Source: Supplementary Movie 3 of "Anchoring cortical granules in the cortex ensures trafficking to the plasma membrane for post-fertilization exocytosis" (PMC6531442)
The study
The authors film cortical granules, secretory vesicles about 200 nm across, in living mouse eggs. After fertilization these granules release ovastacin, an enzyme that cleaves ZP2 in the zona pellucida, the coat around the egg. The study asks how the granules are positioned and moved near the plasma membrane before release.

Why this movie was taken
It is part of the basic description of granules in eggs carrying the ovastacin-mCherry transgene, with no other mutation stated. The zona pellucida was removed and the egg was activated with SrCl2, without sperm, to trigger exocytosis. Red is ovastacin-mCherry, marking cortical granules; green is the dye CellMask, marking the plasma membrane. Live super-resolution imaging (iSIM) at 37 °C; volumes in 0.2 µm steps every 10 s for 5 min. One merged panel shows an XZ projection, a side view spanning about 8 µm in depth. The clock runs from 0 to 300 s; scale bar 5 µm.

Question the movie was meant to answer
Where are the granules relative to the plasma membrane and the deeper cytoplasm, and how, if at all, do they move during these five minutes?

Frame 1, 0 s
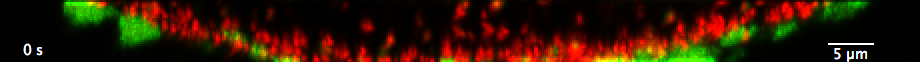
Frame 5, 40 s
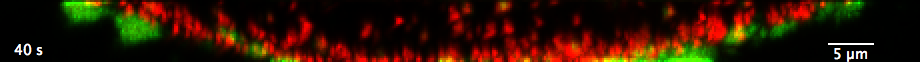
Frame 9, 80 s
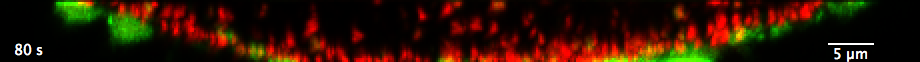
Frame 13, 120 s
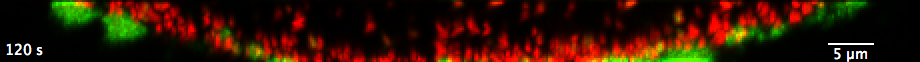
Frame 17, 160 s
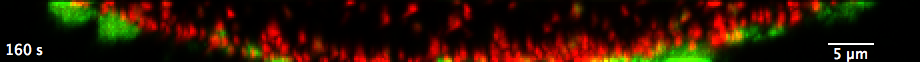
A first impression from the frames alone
Left cortex stretches mainly in a narrow zone beside the base, rather than moving as one sheet. Seen: four CellMask landmarks on the left side can be followed through the movie. By eye, the base patch shifts outward about 1-2 µm, the next patch about 3 µm, the next about 4 µm, and the outer thick patches about 4-5 µm. The spacing between the three lowest landmarks grows by roughly half, while the spacing from there to the inner thick outer patch hardly changes. Strain is therefore concentrated next to the base, and the upper flank slides almost as a unit. The third landmark also ends higher than it began, whereas simple settling would lower membrane onto the substrate. Inference: the egg may be pulled or actively flowing tangentially, with a compliant hinge beside an anchored base. Granules there ride along and are spread out, which would also place the band thinning at this hinge. The right flank shows nothing comparable. Neither the background nor the notes explain a localized strain zone.

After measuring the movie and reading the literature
Egg's left flank shifts outward unevenly, in jerks
In one film of one coat-free mouse egg on sticky glass, membrane spots on the left flank shift outward more than the spot at the edge of the base, and the gap beside the base opens only in the second half, with a jerk, rather than stretching steadily at a fixed hinge; the cause is untested.

What cannot be tested comes first. There is one egg, one flank and one sideways projection, with no unactivated or inhibitor-treated egg in this view, so the cause of the movement is untested. A test I added also failed: at six green spots on the base, granule displacement did not differ robustly from that of the spot at any of the six. I therefore drop the claim that the granule layer slides over pinned membrane.

What is seen is an uneven outward shift of the left flank. All five left landmarks move outward: the base patch by 10 display pixels, then 27, 39, 33 and 43. Two of the four gaps between them, those nearest the base, lengthen most, by 65% and 55%; the long gap above changes by -6% and the outermost by +16%. Frame noise is under 2 pixels. Stage drift is ruled out by spots further along the base that shift about 2 native pixels or less.

The proposed steady hinge is not what the pixels show. The gap beside the base is unchanged in the first half (+3%) and opens in the second (+60%), when the second patch jumps, rebounds once and runs outward. The upper flank is not one sheet: the spacing of its two thick patches falls 16% and then rises 38%. The third patch fades to a third and divides, so the second wide gap depends on which piece is followed. That leaves one well-founded opening gap.

Granules do not supply a hinge. Their outward shift falls off broadly and noisily, where the same code finds a sharp step in a synthetic hinge, and values near the base change with frame lag.

My preferred explanation, at about 55%, is one-sided spreading or sliding of a zona-free egg on poly-L-lysine glass, with some basal spots held. The left outline drops as its tip advances. Against it, another stimulated egg filmed from below in movie 6 was stable. A projection effect, with spots at different depths in y, is the main rival. Active cortical flow remains possible.

The paper does not describe this in the text, legends and figures I examined, including Fig. 1g, the figure of this experiment, and Figs 2-5 and 7. Its movie and figure bars disagree for the same egg, so microns need care. The nearest work I opened is cortical flow and friction in ascidian eggs. What remains new is small: uneven, jerky flank movement in one mouse egg, probably a mounting effect. The XYZ volumes would decide it.

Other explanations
(a) Projection or landmark-identity effect, about 25% as the main cause. Patches at similar x may lie at different y, so outward spreading gives different x-shifts without local strain. For: P3 fades and divides; red shows no sharp step. Against: base and P2 stay bright and continuous, and their gap changes far beyond noise. Needs XYZ data.
(b) Reader's compliant hinge in a pulled or actively flowing cortex, about 10%. For: total strain largest near the base. Against: no base-P2 strain in the first half, upper patches not one unit, no granule step, though granule data are weak. Needs inhibitor and unactivated eggs.
(c) Rigid rolling, under 5%. For: left outline drops and right rises a little. Against: right flank does not move left at equal height; P3 rises rather than sinks.
(d) Stage drift, under 2%: fixed spots.
(e) Exocytosis-linked membrane flow, under 5%: not tested here.

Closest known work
Nearest opened: PMC10866705 (passages), ascidian oocytes: fertilization-driven cortical actomyosin flow with friction against a neighbouring layer. Same: tangential cortex movement in an egg. Differs: species, polar whole-egg flow, no glass-held spots. Left as new: only the uneven, jerky shift of left-flank membrane spots in one mouse egg on glass.
PMC6531442 (source, opened): same movie; does not report it.
PMC3179692 (opened, passages): zona-free, SrCl2-activated mouse eggs; membrane protrusion and invagination at second polar body extrusion. Differs: spindle-linked.
PMC5187413 (opened, passages): granule transport in mouse oocytes; no membrane strain in the passages seen.
PMC10043271 (search result only): liposomes with a cortex that adhere and spread on a surface.
PMC6310882 (search result only): live granule exocytosis after strontium.

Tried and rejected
Granule layer sliding over pinned spots: 0 of 6 spots robust across windows and lags; dropped. Red step at the hinge: not seen, although synthetic step and ramp controls are recovered. Stage drift: rejected. Rolling: rejected. Upper-row correlation: too noisy (errors mostly 11-15 px). General drift in this preparation: movie 6 stable.

